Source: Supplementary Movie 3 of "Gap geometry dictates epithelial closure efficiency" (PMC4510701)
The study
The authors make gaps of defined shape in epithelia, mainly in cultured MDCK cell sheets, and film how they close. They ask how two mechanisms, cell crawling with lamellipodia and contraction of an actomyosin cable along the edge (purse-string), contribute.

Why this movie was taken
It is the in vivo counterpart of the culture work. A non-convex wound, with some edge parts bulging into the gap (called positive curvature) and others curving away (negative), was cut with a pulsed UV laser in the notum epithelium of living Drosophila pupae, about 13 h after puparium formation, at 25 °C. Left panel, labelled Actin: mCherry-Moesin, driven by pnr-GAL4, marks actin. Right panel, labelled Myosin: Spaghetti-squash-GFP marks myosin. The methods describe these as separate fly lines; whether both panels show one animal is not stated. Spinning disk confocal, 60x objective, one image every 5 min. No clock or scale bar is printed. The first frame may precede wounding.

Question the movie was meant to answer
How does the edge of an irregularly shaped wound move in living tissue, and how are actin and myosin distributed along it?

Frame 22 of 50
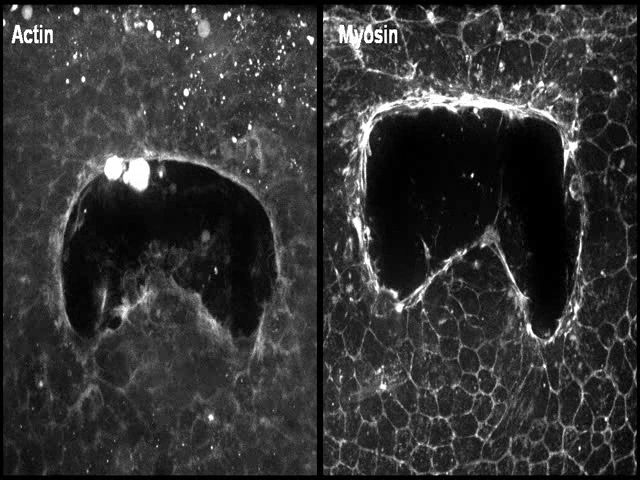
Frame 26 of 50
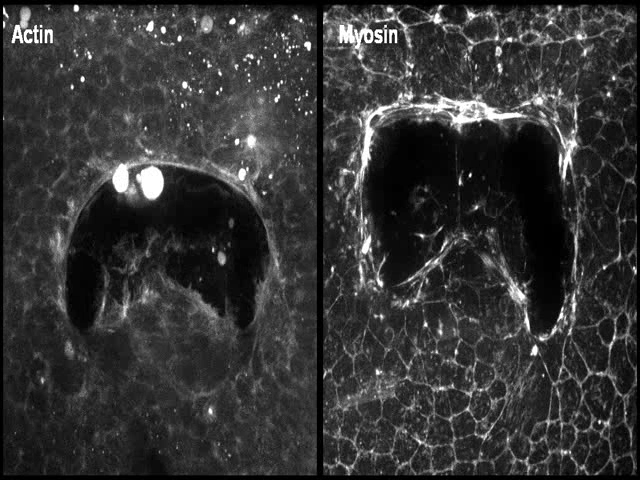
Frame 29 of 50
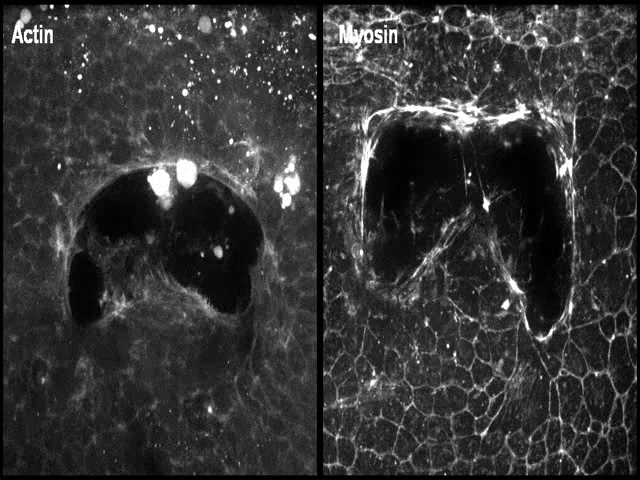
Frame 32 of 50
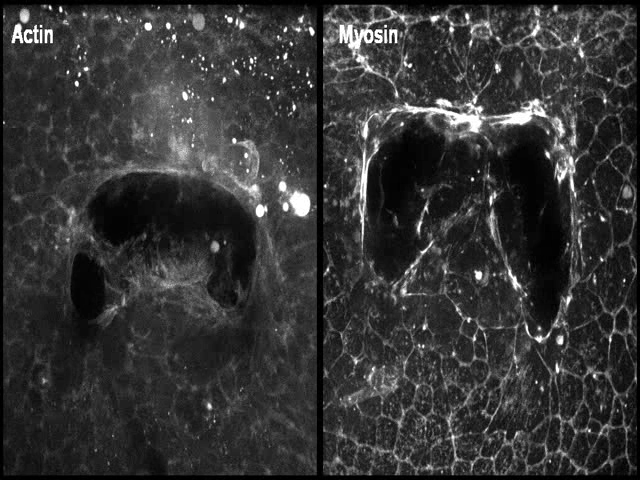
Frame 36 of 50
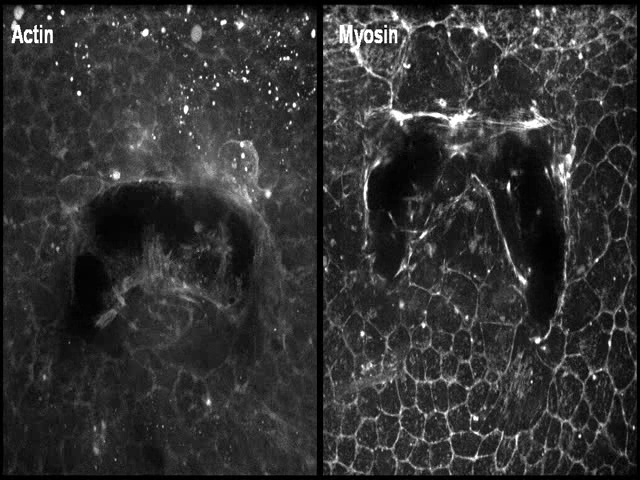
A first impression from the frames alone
The two cable arms uncouple at the apex before the tongue advances, and a new apex forms beside the old one. At frame 24 the compact knot at the tip has become a loose web. At frame 26 the broader flank's arm ends in a new arch to one side, while the narrower arm ends in a faint smear near the old tip. The tip is clearly farther into the gap by frame 29, and the arms form a pointed apex again by frame 36. This looks like exchange of cable segments and not uniform loosening. Lost coupling could relieve the backward pull that a tensed cable should exert at positive curvature, allowing crawling to move the tip. The order is visible; the release of tension and its causal role are inferred.

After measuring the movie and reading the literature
Myosin cable opens at wound tip before advance
In the one fly pupal wound filmed for myosin, the cable over the tip of a tissue tongue came apart roughly 15-20 minutes before the tip moved into the gap; whether losing the cable freed the tip is untested, and fine myosin strands towards the opposite edge were already there.

What cannot be tested comes first: nothing in these files measures tension, depth or a second animal, so no cause can be assigned. The claim concerns one wound and one event.

A tongue of epithelium that points into a wound should be pulled back by a tensed cable around its tip. The first reader saw the two arms of the myosin cable part at the tip shortly before the tip advanced.

The parting is real. Local contrast at the weakest point across the tip was at least 13 in 15 of 16 frames from 8 to 23, and between -2 and +2 in all 15 frames from 24 to 38. Over frames 24-34 the two arms remained detectable. There was no global jump in brightness. Some evidence is less tidy. Intact tissue sometimes gives similar values, the left arm also had weak points, and a brightening interior exaggerates the drop in my earlier measure. A shift of the cable out of focus remains possible.

The tip began to move at about frames 27-28, 10-20 min after the opening, and went 55-60 pixels by frame 36. The left arm lengthened first and the right followed. The first reader's re-formed point is present as a shape at frames 33-36, but contrast across it did not recover, so rejoining is not confirmed. Exchange of segments was not shown.

The proposed release of tension is undecided. In cultured cells, cutting both flanks lets a finger advance (Movie 7), but there the concave regions moved about as far, and Movie 7 has no uncut control. The uncut Movie 2 also advanced a little before falling back. In the fly wound, fine strands from near the tip towards the opposite rim appear at frames 21-23, before the opening is complete, though they are faint in places. Release, pulling by strands, and loss of cable caused by protrusion all fit. I lean to remodelling at a protruding tip, at about even odds.

The paper already reports discontinuous cables at convex tips in culture and suggests that protrusions perturb them. Its figure of this wound shows 90 and 180 min, either side of the opening; Fig. 1, named in the movie legend, shows only cultured gaps. What remains is a single in vivo time order, a new case of a known kind. Two likely relevant papers could not be opened. The useful test is depth-resolved, two-colour imaging every 30 s in several animals, cutting strands or arms at the stage of frames 21-23.

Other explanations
(1) Loss of coupling frees the tip (first reader). For: order in 1 of 1 wound; in MDCK, cutting both flanks lets the finger advance (paper, quadruplicate). Against or weak: in those cuts the negative regions advanced about as far as the tip (Fig. 4f), so tip release is not isolated; strands and knot widening come first; tension unmeasured. 0.2. (2) Strands to the opposite rim pull or guide the tip. For: present from 21-23, stronger in 26-30, arch of frame 26 near the foot of the x 457 strand. Against: position changes from x about 502 to 457 over 23-25; frame 24 weak; no sign of load; could be filopodia, folds or debris. 0.15. (3) Cable moves out of focus or another layer is seen. For: imaging depth unknown, wound floor brightens steadily. Against: arms beside it remain, loss passes through a web over about 3 frames. 0.15. (4) Exchange of cable segments: not needed; the same two arms appear to lengthen in turn; not separately tested.

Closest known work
Nearest opened: PMC4510701, the source. Same: discontinuous cable at positive tips, link to protrusions, tip release by cutting. Left as new: one in vivo time order (opening, then advance). PMC7810754 (opened, passages): lamellipodia with discontinuous cables; differs, cell extrusion. PMC12527913 (opened, passages): crawling at convex and purse string at concave edges; no opening event in the passages seen. Abstracts only, not opened: PMC4309897, PMC5735930, PMC3994776, PMC13754217 (mouse spinal zippering with cable constriction and pioneering contacts, nearest to the strand rival). Could not be opened: PMC6456019, PMC3585516, so prior report there is not excluded.

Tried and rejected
Fixed arm windows in a check missed the left arm before frame 24 (meaningless normalised values); replaced in checks. A check is partly confounded by a brightening interior, hence the local-contrast test with six tissue nulls. Front detection fails after frame 30. Strand hits in frames 8-12 are debris spots; frame 20 is not counted. Right-arm end tracking is threshold-sensitive and was not used for recoil. Movie 2 values after the tongue flattens (from about frame 111) are invalid; my earlier statement that its tip held or retreated was wrong, it first advanced. Actin panel not used for timing: outline and tip differ by eye from the myosin panel; not formally tested.

